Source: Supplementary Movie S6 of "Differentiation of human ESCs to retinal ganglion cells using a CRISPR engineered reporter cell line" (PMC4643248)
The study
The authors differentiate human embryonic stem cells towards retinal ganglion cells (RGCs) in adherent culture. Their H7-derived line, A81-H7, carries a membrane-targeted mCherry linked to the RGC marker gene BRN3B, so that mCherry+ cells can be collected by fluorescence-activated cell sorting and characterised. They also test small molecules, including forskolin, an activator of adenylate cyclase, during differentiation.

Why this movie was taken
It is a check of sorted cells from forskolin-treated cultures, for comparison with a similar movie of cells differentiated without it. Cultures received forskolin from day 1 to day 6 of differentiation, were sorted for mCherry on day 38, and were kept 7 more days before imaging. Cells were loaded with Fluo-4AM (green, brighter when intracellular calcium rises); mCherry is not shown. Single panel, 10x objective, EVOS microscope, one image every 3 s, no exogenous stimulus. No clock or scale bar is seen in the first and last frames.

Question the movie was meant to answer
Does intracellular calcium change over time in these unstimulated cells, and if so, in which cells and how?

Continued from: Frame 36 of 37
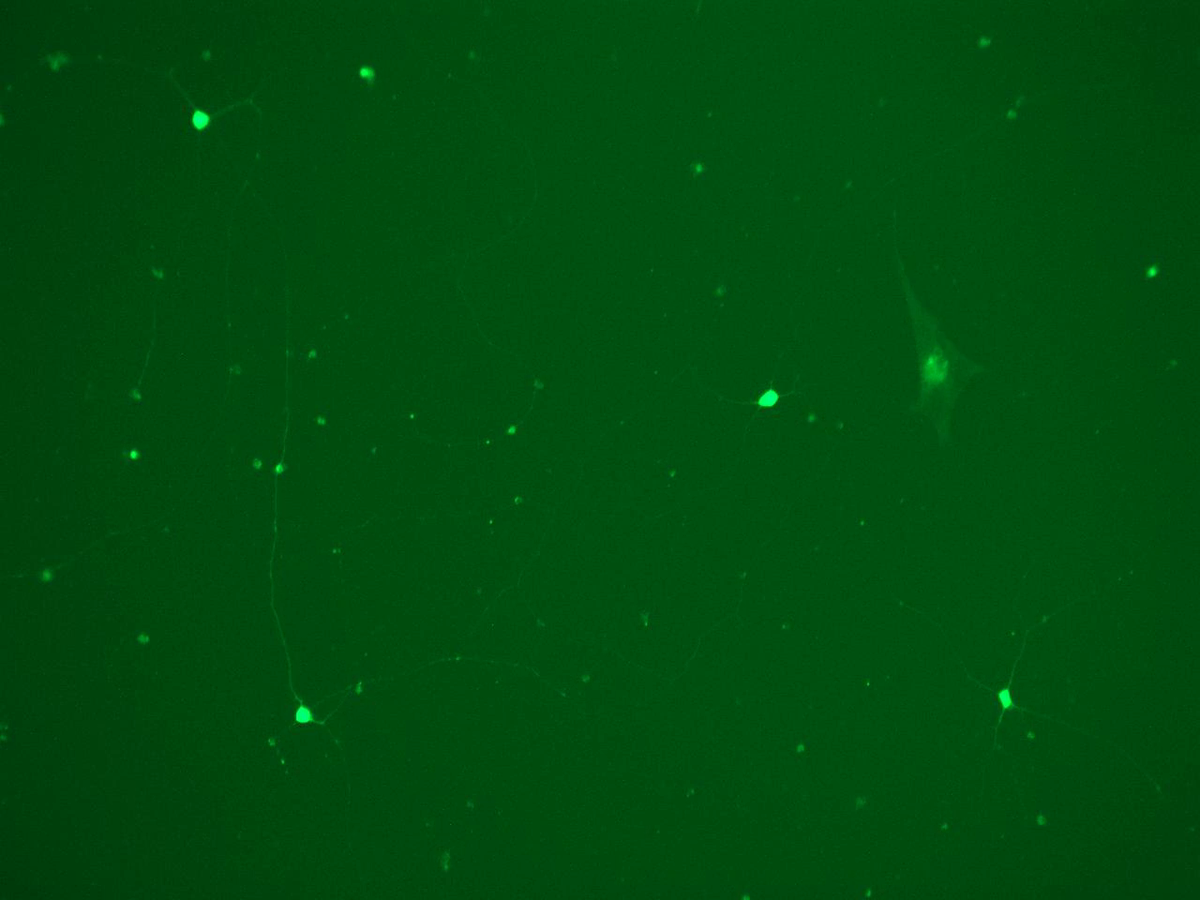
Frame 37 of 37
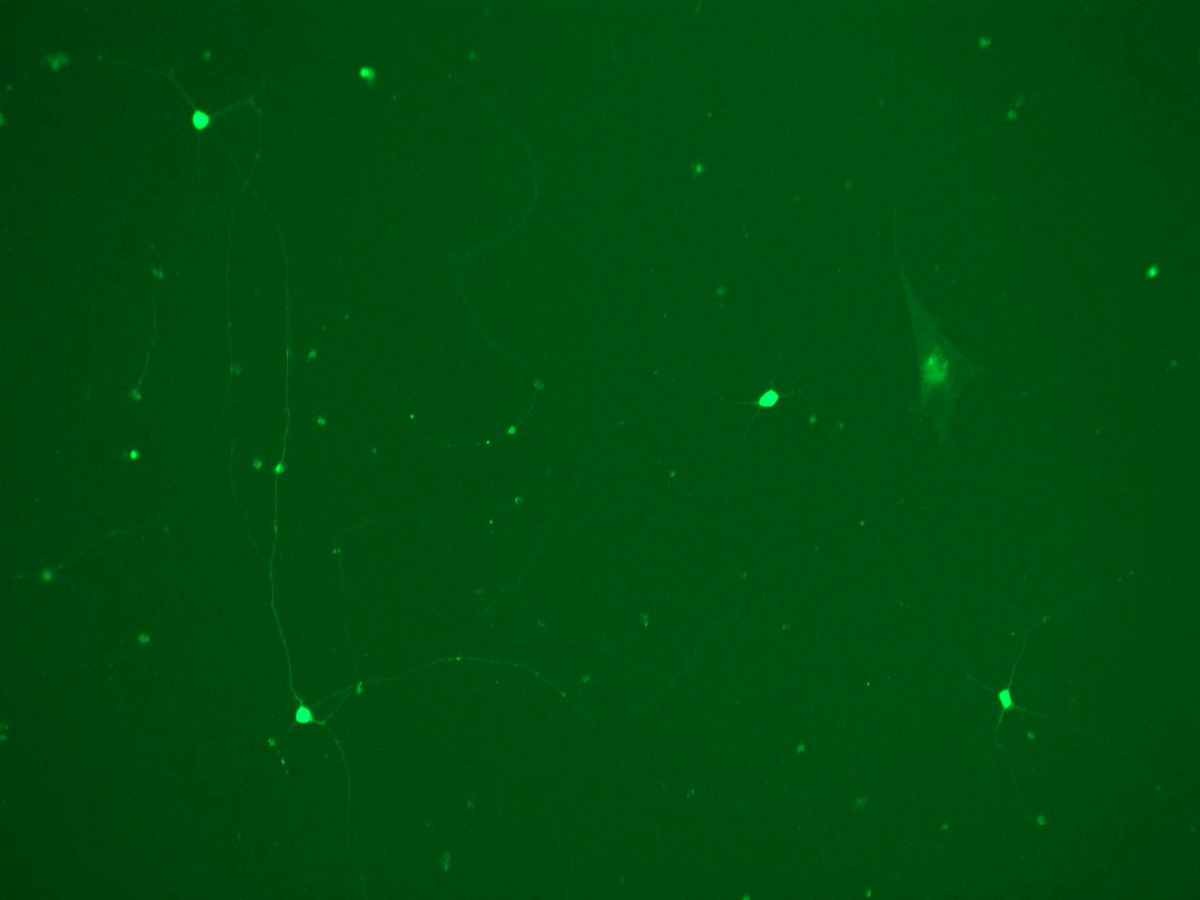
The two left neurons both show a new calcium rise within this single 3 s step. The lower cell's clearance is cut short as the linking process and side branches brighten together, while the upper cell's branches and thin long process reappear. Rapid calcium entry during spiking remains the likeliest cause. The two cells also rose together about 12 s and 24 s earlier, but they have risen apart more often, so chance remains possible.

With both cells lit, their anatomy is clearer. The lower cell's long process crosses the upper cell's thin one and points at the upper soma, while the thin process turns away. The short side branch joining the link brightens with the lower cell and probably belongs to it. Contact at the crossing or the soma is possible, though a synapse is not shown.

The central neuron does not join in and its arbor stays faint, arguing against a culture-wide event. The right-hand neuron shows no clear change, and the flat cell stays steady.

Overall, three of the four neurons generate repeated, irregular, mostly unsynchronised transients without stimulation, which fits excitable neurons. The movie alone cannot show their mechanism, RGC identity or any effect of forskolin.

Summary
These sparse, sorted human cells look like neurons that produce their own calcium rises. Probably, spikes open voltage-gated channels, calcium enters along the neurites, and pumps and buffers then clear it; the movie does not test this mechanism. Thin neurites report the changes best, because the centres of the bright somata are near saturation.

The central neuron lit its arbor at about 3, 24, 57, 84 (weakly) and 93 s, usually fading within several seconds. The lower-left neuron rose repeatedly, including at about 9, 30 and 45 s. From about 66 s, closely spaced rises kept its long process elevated, with a last peak at about 96 s; it largely cleared by about 105 s and rose again at 108 s. The upper-left neuron followed another irregular schedule, with peaks including about 18, 27, 33, 54, 60, 69, 84, 96 and 108 s. The two left cells rose together at about 84, 96 and 108 s, and the central cell joined weakly at 84 s, but most events were separate and no culture-wide event appeared. The right-hand neuron showed only slight changes, and the flat, probably non-neuronal cell had no transient.

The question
Yes: intracellular calcium changes without a stimulus in three of the four neuron-like cells, as repeated, irregular, mostly unsynchronised transients along whole neurites. Frames 2, 9, 20 and 32 show the central cell's clearest events. Frames 4, 11 and 16 show the lower-left cell active, frames 7, 10 and 21 the upper-left cell, and frames 33 and 37 both left cells. The steady flat cell, and left cells that often move in opposite directions, argue against a general lamp or focus artefact.

The movie answers clearly that changes occur, but only partly in which cells and how. Identity rests on the sort and cell shape, somata may hide changes, 3 s sampling misses single spikes, and no forskolin-free comparison is shown here.

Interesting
1. The neurons differ mainly in how often they rise. Well-separated transients mostly halve in roughly 3 to 5 s in both the central and lower-left cells, so the lower-left cell's elevation for about 30 s probably reflects closely spaced rises rather than slow clearance. The timing difference is fairly sure; its cause, such as channels, input or maturity, is not. Faster imaging with patch recording, then tetrodotoxin, calcium-channel blockers or store depletion, would separate these causes.

2. The lower-left cell's long process crosses the upper-left cell's thin one and points at the upper soma. Over the movie, several upper-left rises (18, 33, 54, 60, 84 and 96 s) were followed about 12 s later by a lower-left rise. That is far too slow for a direct synapse, not every rise was followed, and the lag was found after the fact in a short record, so chance is possible. Longer paired recordings, receptor or gap-junction blockers, and synaptic-marker staining would test it.

3. The right-hand neuron stays nearly quiet despite good loading and intact neurites; its slight changes are near the limit of detection. It may be less excitable, lack input, or fire below detection. Its lack of large transients over 108 s is fairly sure, the reason unknown. Longer recording, mild depolarisation with potassium, and later BRN3B staining would help.

